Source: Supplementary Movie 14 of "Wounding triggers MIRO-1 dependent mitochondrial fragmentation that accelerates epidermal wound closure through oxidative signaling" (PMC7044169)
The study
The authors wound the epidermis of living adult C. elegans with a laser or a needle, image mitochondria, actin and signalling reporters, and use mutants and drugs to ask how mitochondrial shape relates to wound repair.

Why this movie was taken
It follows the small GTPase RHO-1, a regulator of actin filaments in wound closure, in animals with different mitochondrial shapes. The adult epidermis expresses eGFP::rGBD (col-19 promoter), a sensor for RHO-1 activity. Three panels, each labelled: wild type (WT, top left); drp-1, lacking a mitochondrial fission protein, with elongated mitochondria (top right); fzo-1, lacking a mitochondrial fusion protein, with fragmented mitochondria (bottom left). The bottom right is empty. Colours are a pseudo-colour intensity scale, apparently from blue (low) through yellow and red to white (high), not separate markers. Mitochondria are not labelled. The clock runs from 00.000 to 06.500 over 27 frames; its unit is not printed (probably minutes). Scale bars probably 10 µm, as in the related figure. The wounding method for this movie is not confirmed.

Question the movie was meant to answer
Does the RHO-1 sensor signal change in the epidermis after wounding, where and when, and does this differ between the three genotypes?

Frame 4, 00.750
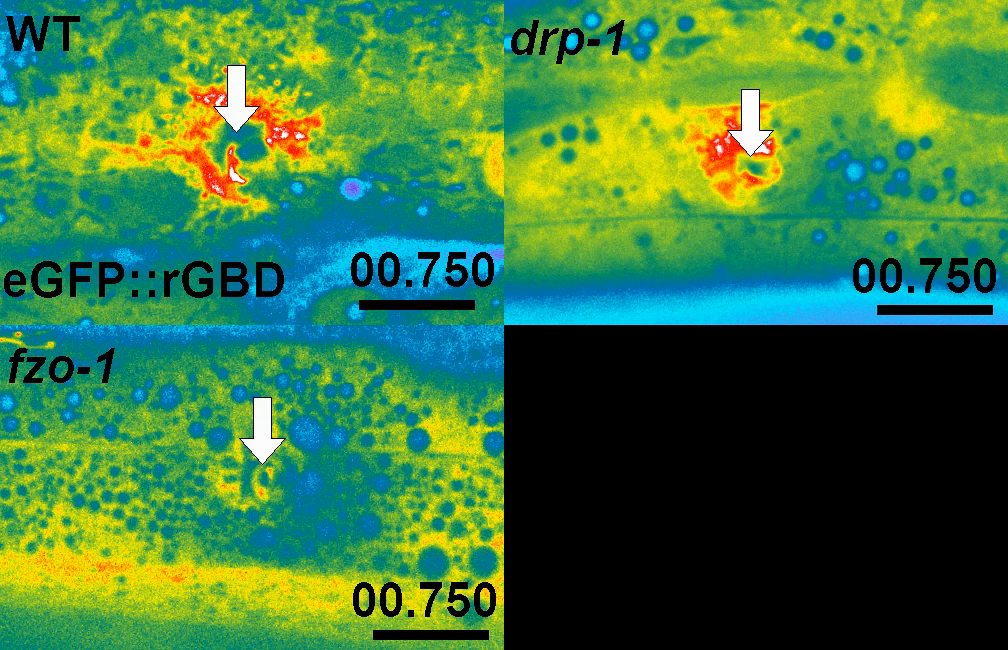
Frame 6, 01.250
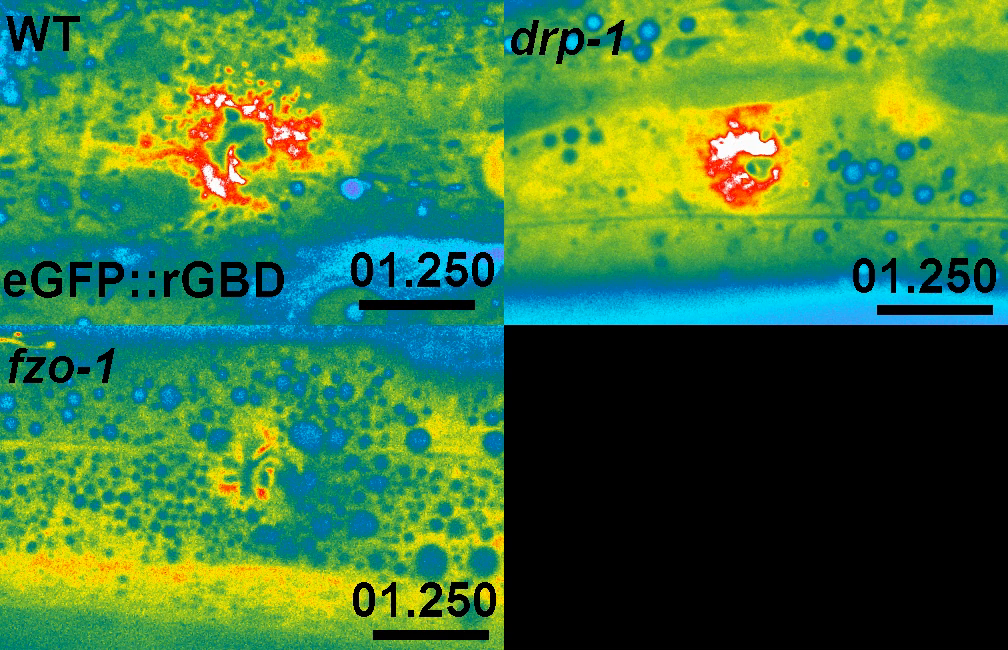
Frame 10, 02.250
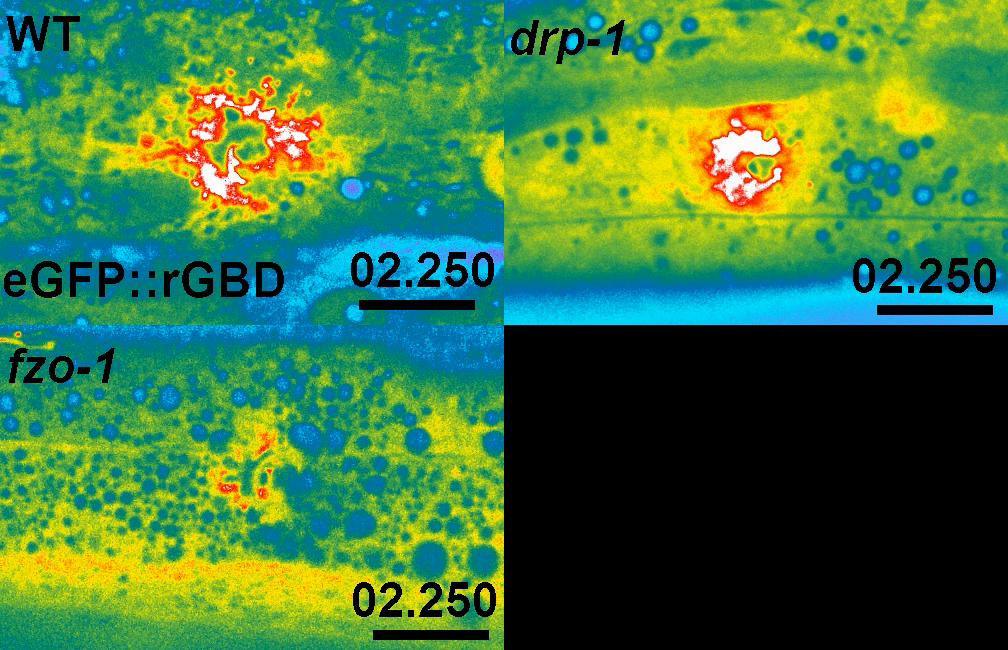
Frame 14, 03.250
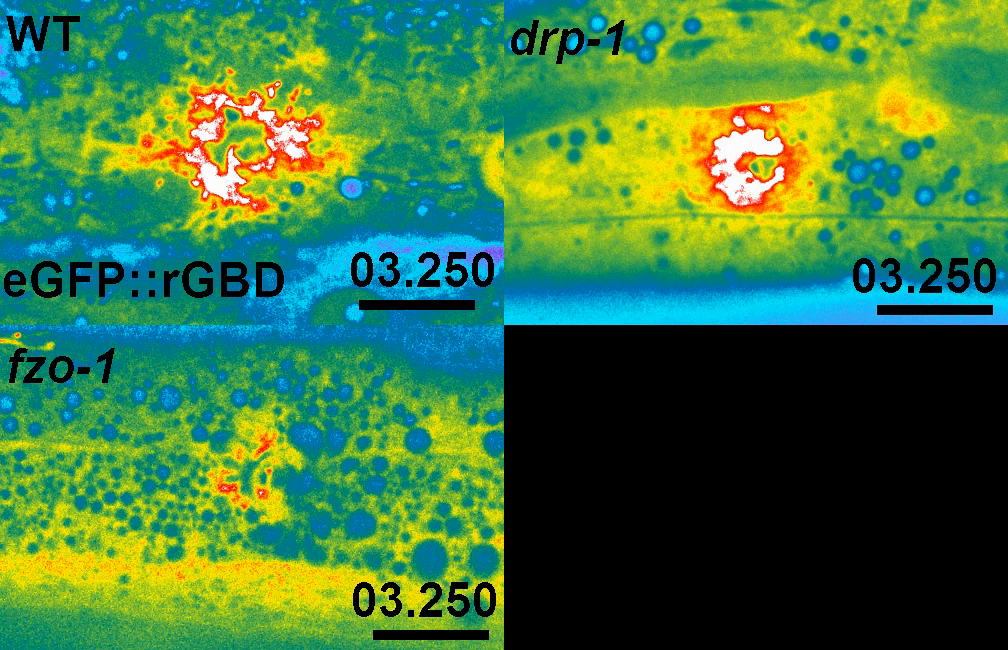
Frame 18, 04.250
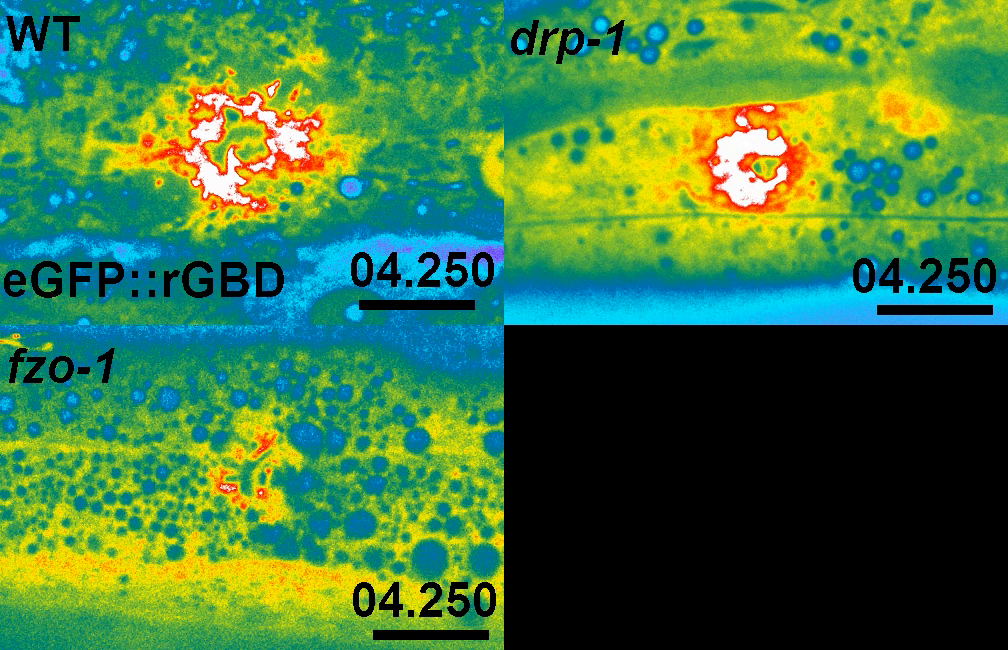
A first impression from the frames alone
One-sided loss of cytoplasmic sensor, refilled in drp-1 but persistent in fzo-1. Frames: at 00.750 the cytoplasm dims sharply on one side of the wound in both mutants. The drp-1 zone largely recovers over the next few minutes, whereas the fzo-1 zone stays dark to 06.500 and almost all fzo-1 sensor foci lie on the other side. Inference: crowded organelles may hinder diffusion through the shared cytoplasm, so the poor fzo-1 response may reflect limited supply of sensor, or of RHO-1 and its activators, as well as mitochondrial signalling. Local leakage, bleaching or a tilt in focus could also produce a dark zone.

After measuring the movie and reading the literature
Dark patch beside laser wounds, normal worms too
In the one normal and two mutant worms filmed, the cell fluid mainly to the lower right of the laser wound goes dark at once, so the patch is not special to the mutants; it refills more slowly in the single fzo-1 worm, but neither the cause of the patch nor a role for crowded organelles has been shown.

Untested first: there is no soluble control protein, no bleaching record and one animal per genotype, so the cause of the dark zone is inferred. An independent bleaching check came out mixed.

What is seen. At frame 4 the cytoplasm right of and below the wound darkens abruptly in 3 of 3 animals: lower-right change -196 in wild type, -173 in drp-1 and -210 in fzo-1 colour-scale units, against a pre-wound SD of 6-7. The first reader left out wild type, where the loss is broader and overlaps a field-wide fall. The loss leans to the same image side in all three, though lower-left dims as well. Large organelles are clearly richer on that side in only 1 of 3, drp-1. So neither mutant genotype nor organelle side is needed for it.

Refill differs, but less than described. By frame 22 drp-1 regains 58-70% and fzo-1 33-39% in the two right-hand sectors. With organelles and ring excluded, the fractions are 0.33 and 0.24, or 0.66 and 0.48 after far-field correction. fzo-1 is slower, not static.

What makes the zone? The movie is laser wounding. Off-centre bleaching fits the abruptness and shared direction, and Movie 2 loses its GFP completely in the shot frame. But GFP near the wound falls at the shot in only 3 of 5 other animals; it rises in Movie 7 top and is unchanged in Movie 9, with no common side. The tissue plane also changes (structure correlation 0.98 to 0.25-0.44), and the drp-1 zone stops at a tissue border, which suggests leakage or displacement. I hold a laser-shot effect not specific to genotype at about 85%, and a purely technical one at about 55%; 'artefact' is the best single label, not a proven one.

Does crowding delay refill? In fzo-1, denser organelle areas regained less (slope -0.51), beyond what simulated jitter gives. But mapping organelles after the wound cuts it to -0.13 with an interval including zero, and cytoplasm outside the zone gives -0.28. The correlation is not specific to refilling.

Does supply explain weak RHO-1 signalling? The separate fzo-1 animal in Fig. 7f has weak foci all round, and weakness is plotted for 44 fzo-1 and 46 eat-3 animals. The published account is oxidant inhibition of RHO-1. Supplementary Fig. 7, now opened, has no sensor panel. The paper passages and figures checked do not mention the zone. What remains is a caution about one-sided baseline loss near laser wounds, to be settled by free-GFP recovery in each genotype.

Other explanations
(a) Leakage, dilution or displacement of cytoplasm at the wound (about 30% main cause). For: edge of drp-1 zone follows a tissue border; lower-left dims too. Against: same image side in 3 of 3. It would be a real wound event, so 'artefact' is not proven.
(b) Organelle crowding slows refilling in fzo-1 (about 20% contributes). For: fzo-1 right side, gain from frame 5 to 13 falls with organelle density, slope -0.51 (-0.67 to -0.30); simulated 2-px jitter gives only -0.05, so jitter alone does not explain it; at 60-90 px, where organelles are sparse, fzo-1 refills like drp-1 (0.64, only 119 px, against 0.69). Against: with organelles mapped from post-wound frames the slope shrinks to -0.13 (-0.29 to 0.02), drp-1 -0.03 (-0.16 to 0.09); and cytoplasm outside the zone, which needs no refill, gives -0.28 (-0.41 to -0.17) in fzo-1 and -0.19 (-0.30 to -0.10) in drp-1. So the correlation is not specific to refilling. WT 0.06 (null).
(c) Limited supply explains the weak fzo-1 RHO-1 response (about 5%). Against: the one fzo-1 image in Fig. 7f has a weak ring all round with no evident one-sided dark zone; weakness is plotted for 44 fzo-1 and 46 eat-3 animals; the better-filled left side here also stays weak. Limit: that image is one other animal and gives no pre-wound frame.
(d) Recruitment to the ring empties the zone: unlikely, since the dip is deepest in fzo-1, which recruits least.

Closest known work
Nearest opened: PMC7044169 (source): same movie and same weak fzo-1 response; does not mention the dark zone or its refill. PMC7855202 (opened at passages): states that mitochondrial ROS inhibits RHO-1 through a redox-sensitive motif; no diffusion account. PMC7043892 (opened at passages): wounds the same epidermis with a 405 nm laser in FRAP mode, so wounding and bleaching can share one tool; other sensors, and a different laser set-up from Micropoint. PMC3192802 (opened at passages): organelles and crowding slow diffusion in dendrites; other cell, no wound. Not opened (abstract openings only): PMC9712903, PMC9497110. Left as new: only an unexplained darkening in 3 animals and slower refill in 1 fzo-1 animal.

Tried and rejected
Mutant-specificity: rejected, WT too (3 of 3). Organelle side predicts dark side: holds in 1 of 3. fzo-1 stays wholly dark: rejected. My own first claim that 4 of 4 other laser movies show instant signal loss: withdrawn; GFP does so in 3 of 5 animals. Red mitochondrial label falls strongly near the shot in 4 of 4 red recordings (Movies 7 top, 7 bottom, 9, 10), but mitochondria also break and lose label, so this is not a bleaching test. Fixed laser offset: no common side in other movies. Organelle-refill slope: original -0.51 in fzo-1 not robust to post-wound mapping and matched by a placebo region. Drift: small in fzo-1 at frames 4, 10, 18 but spoils frames after about 22. Colour-scale nonlinearity: direction survives, size does not. WT refill fraction is not interpretable because the far field keeps falling (0.09 raw, 0.91 corrected).

